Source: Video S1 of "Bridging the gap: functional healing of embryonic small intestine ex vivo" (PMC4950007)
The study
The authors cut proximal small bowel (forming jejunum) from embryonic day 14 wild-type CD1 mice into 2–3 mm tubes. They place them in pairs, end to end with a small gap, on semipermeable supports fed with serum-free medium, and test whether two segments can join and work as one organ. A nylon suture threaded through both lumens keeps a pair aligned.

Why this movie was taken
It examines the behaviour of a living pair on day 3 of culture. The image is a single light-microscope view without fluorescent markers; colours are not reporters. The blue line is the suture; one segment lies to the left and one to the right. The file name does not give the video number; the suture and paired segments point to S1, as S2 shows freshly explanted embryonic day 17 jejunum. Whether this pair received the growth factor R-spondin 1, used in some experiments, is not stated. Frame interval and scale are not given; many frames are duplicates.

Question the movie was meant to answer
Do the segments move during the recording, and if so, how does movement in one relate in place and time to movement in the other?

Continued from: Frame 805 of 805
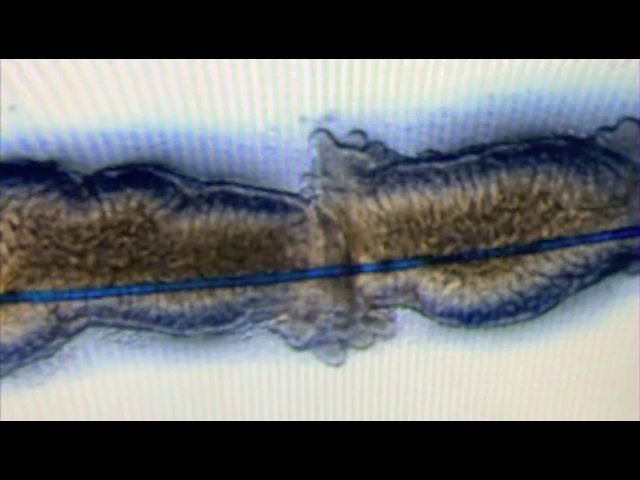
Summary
Two fetal jejunal segments, joined by a ruffled tissue collar, both contract repeatedly. Circular muscle probably drives them, since opposite walls often narrow together, though many rings look oblique or uneven and bending may contribute. No time scale is given, so times are frame numbers.

The left segment contracts three times. In each, a cleft about one and a half tube diameters from the join deepens (peaks near 80, 390 and 740). A second band travels along the tube: away from the join in the first two contractions (about 40–150 and 400–500), toward it in the third (about 570–750). The right segment is already contracting beside the join at frame 1 and does so three more times, with the lower neck starting near 130, 345 and 595. Each of these later contractions then moves outward. Before the first and third of them, the far right wall tightens (from about 91 and 575), and in the first the tightening runs toward the join. The right is at rest by about 800; the left has not fully relaxed. Other work attributes such early contractions to calcium waves through coupled muscle (PMC11458798), but these frames show only movement.

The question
Yes, both segments move, but the movie does not show them working as one. Beside the join, the left band starts near 9, 343 and 691, about every 340 frames; the right neck starts near 133, 347 and 595, about every 210 to 250, besides the contraction already under way at frame 1. The right therefore contracts more often, and its contraction at 130–230 has no left partner beside the join. The segments start together only near 345, when waves leave the join on both sides. No contraction visibly crosses: a right contraction reaches the join near 150 and the left wall beside the collar stays relaxed; a left one reaches it near 740 and the right starts nothing new, though muscle there may still have been recovering. The collar keeps its width within a few percent. Independent rhythms fit best. Weak coupling, by conduction or stretch, is not excluded by so few contractions.

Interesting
The delay from the left to the right start beside the join goes from about +124 to +4 to −96 frames. That steady slip, about 110 frames per left cycle, is what two unlinked rhythms of roughly 340 and 230 frames would give. Confidence is moderate, limited by three left cycles. Longer recordings of wall diameter, before and after cutting the join, would test it.

The left band reverses direction in its third contraction. Known waves in cultured mouse gut of similar age start at random points and run both ways (PMC11458798), and the unpaired gut in the paper's other movie also starts waves at varying places. The reversal is fairly certain; its cause is not. Calcium imaging would show whether the cut ends are favoured starting sites.

The collar stays passive while muscle on both sides contracts. It may lack organised circular muscle, being mostly mesenchyme or everted mucosa, and so separate the two muscle tubes. Confidence is high for the passivity and low for its composition. Staining sections for smooth muscle actin, gap junctions, epithelium and nerves would help.

